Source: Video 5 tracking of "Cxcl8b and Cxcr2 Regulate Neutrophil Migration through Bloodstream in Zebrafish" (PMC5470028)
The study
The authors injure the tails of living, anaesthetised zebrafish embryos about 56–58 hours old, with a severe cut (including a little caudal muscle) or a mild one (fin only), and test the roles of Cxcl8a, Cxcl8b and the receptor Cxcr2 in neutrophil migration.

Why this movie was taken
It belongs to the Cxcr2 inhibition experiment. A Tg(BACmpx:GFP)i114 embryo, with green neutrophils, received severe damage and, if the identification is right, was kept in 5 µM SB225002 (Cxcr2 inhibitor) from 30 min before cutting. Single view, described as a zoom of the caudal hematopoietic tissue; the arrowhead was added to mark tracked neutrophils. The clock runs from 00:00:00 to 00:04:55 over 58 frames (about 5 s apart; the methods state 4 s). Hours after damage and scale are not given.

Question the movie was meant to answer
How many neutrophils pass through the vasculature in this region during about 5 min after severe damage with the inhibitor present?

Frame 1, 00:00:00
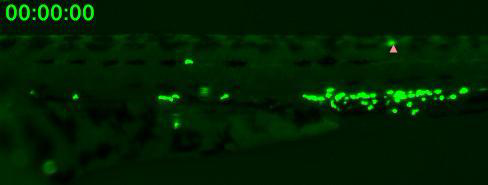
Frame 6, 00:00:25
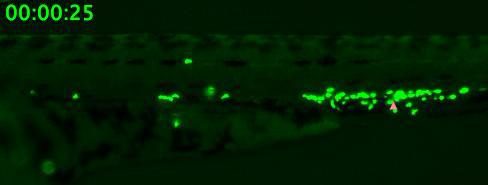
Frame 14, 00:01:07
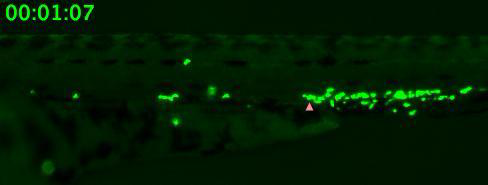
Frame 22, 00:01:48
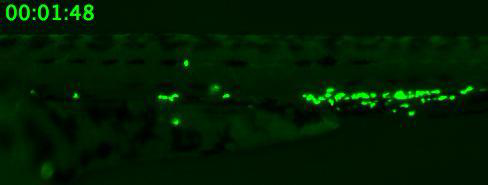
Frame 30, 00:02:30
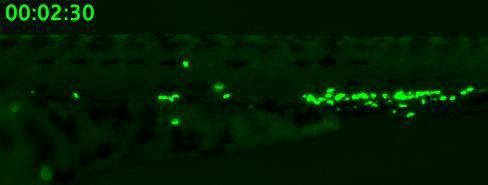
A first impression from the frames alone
Two neutrophils converge from opposite directions on a third, stationary neutrophil. The frames show the blurred cell drifting tailward and the cell above the yolk extension crawling headward. The small neutrophil between them barely moves. By the last frame the three lie in a short dorsoventral column, although both movers began about three cell widths away on opposite sides. The notes treated these as unrelated crawling in two directions. Neutrophils are known to attract each other locally through relay signals such as leukotriene B4, so a small convergence that does not need Cxcr2 is possible. A shared vessel branch or segment boundary could also guide both cells. The blurred cell lies at another depth, and two movers can align by chance.

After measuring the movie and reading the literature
Three neutrophils line up, attraction not shown
In one injured zebrafish embryo, two immune cells crawl from opposite sides until they lie above and below a third that stays put, but they keep a gap and this short flat film cannot tell attraction from two cells following their own paths along the body.

The tests that would settle this cannot be run here: true depth, vessel position, leukotriene block and a longer film are all missing. What follows is one event in one embryo.

After a tail cut, neutrophils leave the caudal blood-forming tissue in blood or by crawling. The first reader saw two crawlers close in from opposite sides on a third, still neutrophil, and proposed local attraction.

The end picture is real. In the arrow-free copy, the middle cell moves 1.5 px in five minutes, the blurred cell goes 21 px tailward and the lower cell 16.5 px headward from frame 34. Static tissue shifts by at most 0.7 px. Part of the claim fails: the lower cell is not visible at the start, shows faintly at frame 14, fades, and crawls brightly only after about frame 32.

Two of two movers end nearer the still cell, at 10.6 and 11.5 px; neither touches it. The blurred cell stops closing at frame 34 and slides past dorsally; the crawler keeps its own level and slows. Softer edges suggest that the blurred cell lies at another depth. All four tracked movers travel mainly along the body axis, three headward and one tailward.

Chance tests disagree, and I report all of them. Randomising only each mover's head-tail direction gives the same ending in 25% of trials, but that is nearly two coin flips by construction. Free directions give 2-3% (8-9% with a loose threshold), and flipping each step separately gives 0.08%, which mainly reflects persistent movement. From the start, three of four movers end nearer their nearest neighbour, one by only 1.7 px, and one ends farther away.

In the second embryo, probably the untreated control, a dim cell closes from about 34 to 13 px on a bright one and a further cell sits 11 px away. The opposite-direction event is not repeated. So loose grouping occurred in two of two embryos, which fits shared anatomy or weak attraction as well as chance.

None of the six main figures plots trunk tracks. The text mentions Cxcr2-independent interstitial movement away from the wound but not this trio. Crawling along trunk vessels after tail cutting is known (PMC7604347), and swarming round a still pioneer is known at wounds (PMC8298094).

I favour independent axial crawling (about 70%) over shared anatomy (20%) and attraction (8%). The alignment is seen; its cause is untested.

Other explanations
1) Shared anatomy (vessel branch, segment boundary, perivascular track), about 20%. FOR: axial lanes; loose trios above the yolk extension in 2 of 2 embryos; neutrophils reported to migrate on vessel surfaces after tail transection. AGAINST: no endothelium label in either embryo; no common stopping point demonstrated.

2) Local neutrophil attraction (for example an LTB4 relay), about 8%. FOR: 2 of 2 named movers approach, the crawler slows, the blurred cell pauses nearby; free-direction null 2-3%; in f9 both neighbours of the bright cell end nearer to it. AGAINST: no contact; the approach plateaus for 24 frames and then becomes tangential; the crawler's faint spot first lies farther off (23.9 to 27.2 px); the upper cell ends farther from its nearest neighbour (33.3 to 57.9 px). Mechanism untested.

3) Drift of stage or tissue, under 2%: at most 0.7 px while the movers go 16-21 px in opposite directions. Focus or pigment masking may explain the crawler's fading (inferred).

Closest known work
Nearest: PMC7604347 (opened, passages only). After tail transection neutrophils leave the CHT, many migrate along abluminal vessel surfaces and some move anteriorly. Same: axial crawling away from the wound. Left over: only this one loose alignment of three cells, of untested cause.

PMC8298094 (opened, passages): swarms form round a rounded, non-motile pioneer neutrophil, with distance-to-pioneer plots. Same: movers around a still cell. Differs: at the wound, with true aggregation, over hours.

PMC6856356 (opened, passages): Cxcr1 promotes clustering at wounds, Cxcr2 bidirectional motility. Differs: at the wound.

PMC7372224 (search abstract only, not opened): LTB4 swarming in damaged tissue.

PMC3413999 (search abstract only, not opened): whether random movement accounts for reverse migration.

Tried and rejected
Drift: rejected. Duplicate or spliced frames: none, frame differences 0.86-1.40. Crawler present from frame 1: rejected. Crawler is the passing cell: rejected, a separate faint streak travels on while the spot stays at x about 248. First automatic track of the dim f9 cell jumped onto the bright cell after frame 46 and was replaced by guided positions. My earlier statement that the other headward cells have no neutrophil ahead is withdrawn: both point roughly at a cell 94-113 px or more away, and the upper cell ends slightly nearer the still pair ahead (36.7 to 34.5 px from frame 34). My earlier reliance on the 25% null is reduced, because it is close to two coin flips by construction.

